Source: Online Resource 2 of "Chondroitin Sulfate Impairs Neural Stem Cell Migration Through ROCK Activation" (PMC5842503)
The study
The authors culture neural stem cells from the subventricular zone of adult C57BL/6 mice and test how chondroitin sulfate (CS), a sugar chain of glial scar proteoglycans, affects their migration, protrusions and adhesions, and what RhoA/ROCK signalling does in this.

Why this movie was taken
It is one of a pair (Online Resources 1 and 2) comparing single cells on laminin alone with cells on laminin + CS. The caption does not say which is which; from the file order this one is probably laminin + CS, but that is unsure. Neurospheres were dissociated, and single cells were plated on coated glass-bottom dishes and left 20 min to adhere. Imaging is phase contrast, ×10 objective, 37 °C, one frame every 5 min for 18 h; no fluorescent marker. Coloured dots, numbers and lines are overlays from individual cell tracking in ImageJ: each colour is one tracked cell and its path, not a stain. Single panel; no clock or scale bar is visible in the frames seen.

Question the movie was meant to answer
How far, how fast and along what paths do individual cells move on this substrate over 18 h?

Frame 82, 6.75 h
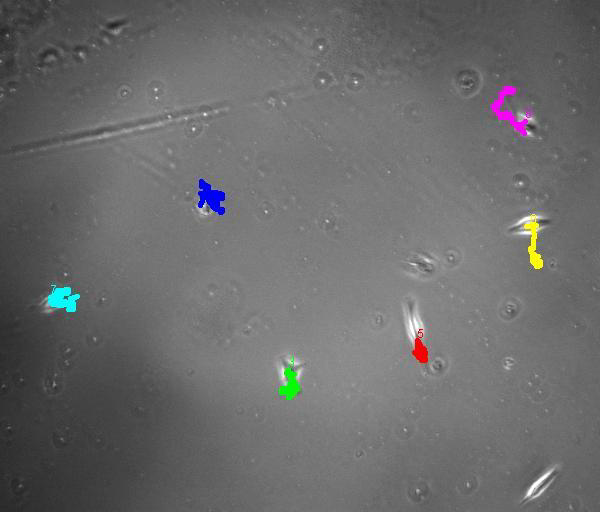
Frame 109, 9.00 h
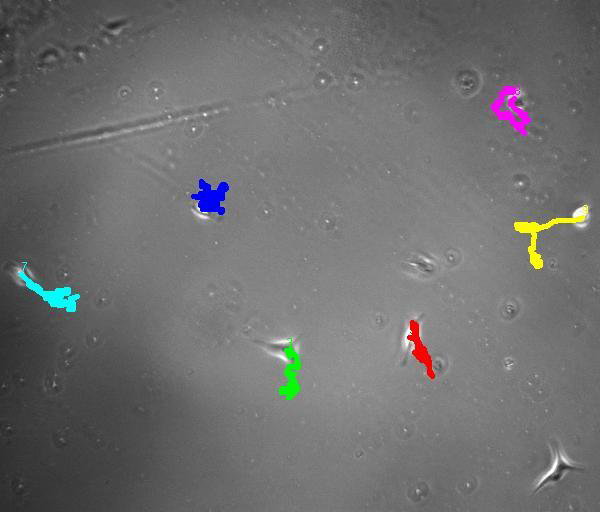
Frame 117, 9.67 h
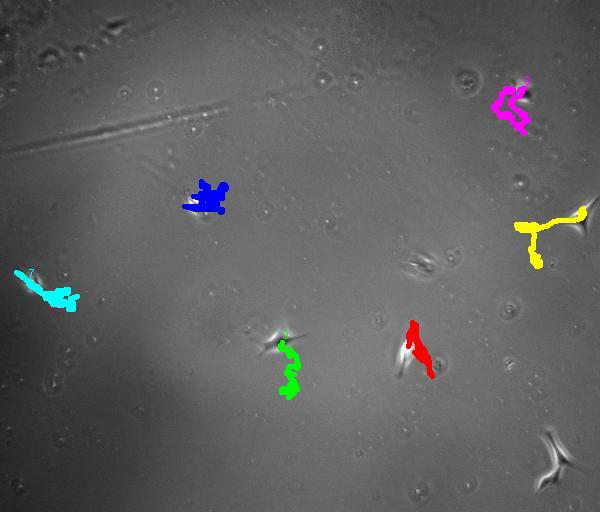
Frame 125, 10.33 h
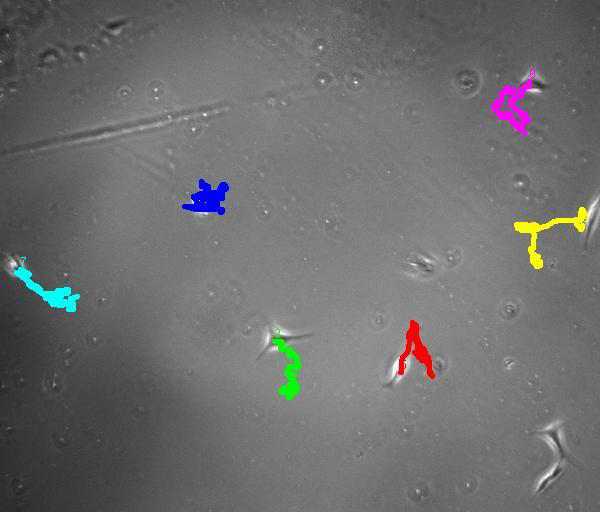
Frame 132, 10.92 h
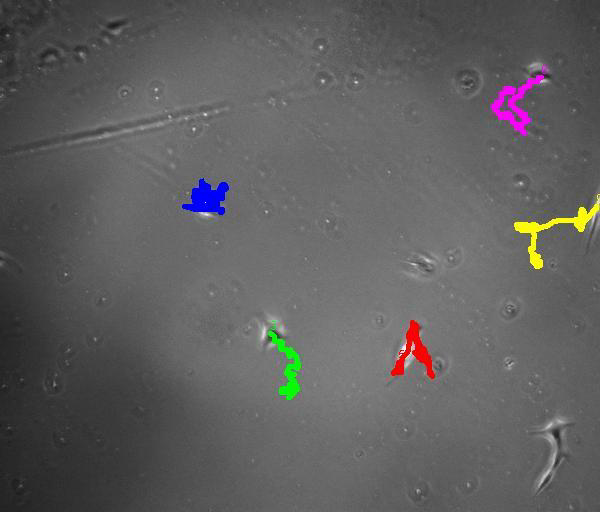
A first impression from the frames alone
Repeated near-right-angle polarity resets, two of them through a rounded ball. Seen: cell 9 moves along one axis, becomes a bright ball (about 6.0 h) and respreads as a spindle across that path. It stretches along the new axis, its trailing end lets go (by 8.67 h), and it is a ball again at 9.0 h. It respreads through several points and by 10.25 h has a spindle across its path again. A further near-right-angle turn at about 12.4 h goes through a three-pointed shape without a ball. Established: a cell that rounds up often keeps retraction fibres and old adhesion sites, which favour respreading along the old axis, so repeated respreading across it is unexpected. Inference: the recoil may strip or exhaust adhesions along the old axis, or those sites may become temporarily unfavourable, leaving the flanks to form the new front. With so few turns in one cell, chance is possible.

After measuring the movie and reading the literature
Migrating stem cell recoils, then respreads across its path
A neural stem cell crawling on a coated dish twice pulled in its tail, became a brief ball and stretched out at a large angle to its earlier line; a similar turn was seen in one cell of the companion movie without the scar sugar, so it is probably an ordinary way for these cells to turn.

The decisive test, the angle of respreading in many cells with an adhesion marker, cannot be run here, and the small count that can be made does not show a crosswise rule. Of 5 shortening-then-respreading events looked at in 4 cells, 2 turned by 70 degrees or more, 1 by 45-60, and 2 went back along the axis.

What cell 9 does is nevertheless clear. It starts as an upright oval. Between frames 64 and 72 its lower end comes in and it becomes a bright compact body at the upper end of its former outline. It puts out a point to the left, another to the right, and becomes a long spindle across its path; the axis goes from about 95 to 15-20 degrees. At frames 103-106 the left end releases and the cell snaps onto its right end as a ball. Three points then appear, one pointing back along the old path until about frame 121, and the new axis differs by about 45-60 degrees, not 90. The cell slides back down along its axis, and at frames 145-149 its lower front widens, splits and forms a spindle 85-90 degrees to the former one, without a ball. So 2 of 3 turns are near-right-angle, and 1 of 2 through a ball.

The third turn suggests a common reading: mass collects at the front after the tail comes in, and two sideways lobes compete. That cause is inferred. The first reader's stripped-adhesion idea is not supported: a process along the old axis is seen after the second ball, and the third turn has no ball.

The turn is not restricted to CS. Fig. 2b identifies Online Resource 1 as laminin. There, cell 3 shortens to a compact bright shape at frames 31-33 and respreads about 70 degrees across its axis, by hand reading, and cell 5 splits its front sideways at frames 124-130. The same cell 5 also reverses along its axis at about frame 160, as red cell 5 does in the main movie at frames 88-94. Rates on the two substrates were not compared.

No division follows either ball. The passages read in the source paper report distance and speed, not turning shape, and Fig. 2b shows this cell only before event 1. Perpendicular re-extension without a cue is a named pattern in Dictyostelium, and zebrafish progenitors reorient strongly after pauses. What remains new is the setting, in 2 cells. I judge it a neat example of a known kind of turn.

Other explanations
1. Respreading at a random angle after recoil. For: the 2, 1, 2 split above covers the whole range of angles; the events were selected by eye; three uniform draws would all be 45 deg or more about 1 time in 8 (inference). Against: front splitting in event 3 is sideways by construction. About 0.3.
2. Recoil strips or exhausts adhesions on the old axis (first reader). Against: a point along the old path persists for about 50 min after the second ball; event 3 needs no ball and follows a reversal along the axis. Not testable here without an adhesion marker. About 0.04.
3. CS-specific or RhoA-driven. Against: the same class of turn occurs in laminin (1 of 2 cells looked at closely with a compact stage); rates were not compared. About 0.04.
4. Mitotic rounding. Against: one cell before and after, two brief balls within 3 h; no nuclear label. About 0.01.
5. Tracking or display artefact: rejected; the cell body itself is visible. About 0.01.

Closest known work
Nearest opened: PMC2581918 (keyword passages). Spontaneous Dictyostelium migration; its 'oscillation' pattern is a cell that extends, then re-extends perpendicular to its long axis, without cues. Same: crosswise re-extension. Differs: amoeboid, minutes not hours, no tail recoil into a ball described in the passages read.
PMC5010735 (keyword passages): zebrafish mesendoderm run-and-tumble, mean angle between runs 56+/-34 and 68+/-37 deg. Same: large reorientation after a pause. Differs: in vivo, tumbles marked by blebs.
Not opened, search openings only: PMC12757058, PMC10150694, PMC5705165, on branching, competing fronts and turning models.
What is left as new: only the setting, adult neural stem cells turning through a tail-recoil ball, in 2 cells. Ten title/abstract searches found no such report, which is weak evidence of absence. Retraction-induced spreading and protrusion pivoting in fibroblasts are recalled leads that I neither found nor read.

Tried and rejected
Background-subtracted segmentation: dominated by the growing overlay, discarded. A second script failed on a bug. Masked segmentation gave usable axes except at about frames 89-93, in the compact frames and after frame 165. Turn angles from the drawn tracks were dominated by jitter and re-crossing, so no population statistic was made. Magenta cell 8: irregular multipolar turns, no clear ball. Blue and cyan cells and the untracked pair in the main movie, and red and blue in laminin, were not examined closely, so no rate per cell is claimed. An angle distribution over many cells, the test the claim needs, cannot be run on two movies with overlays.

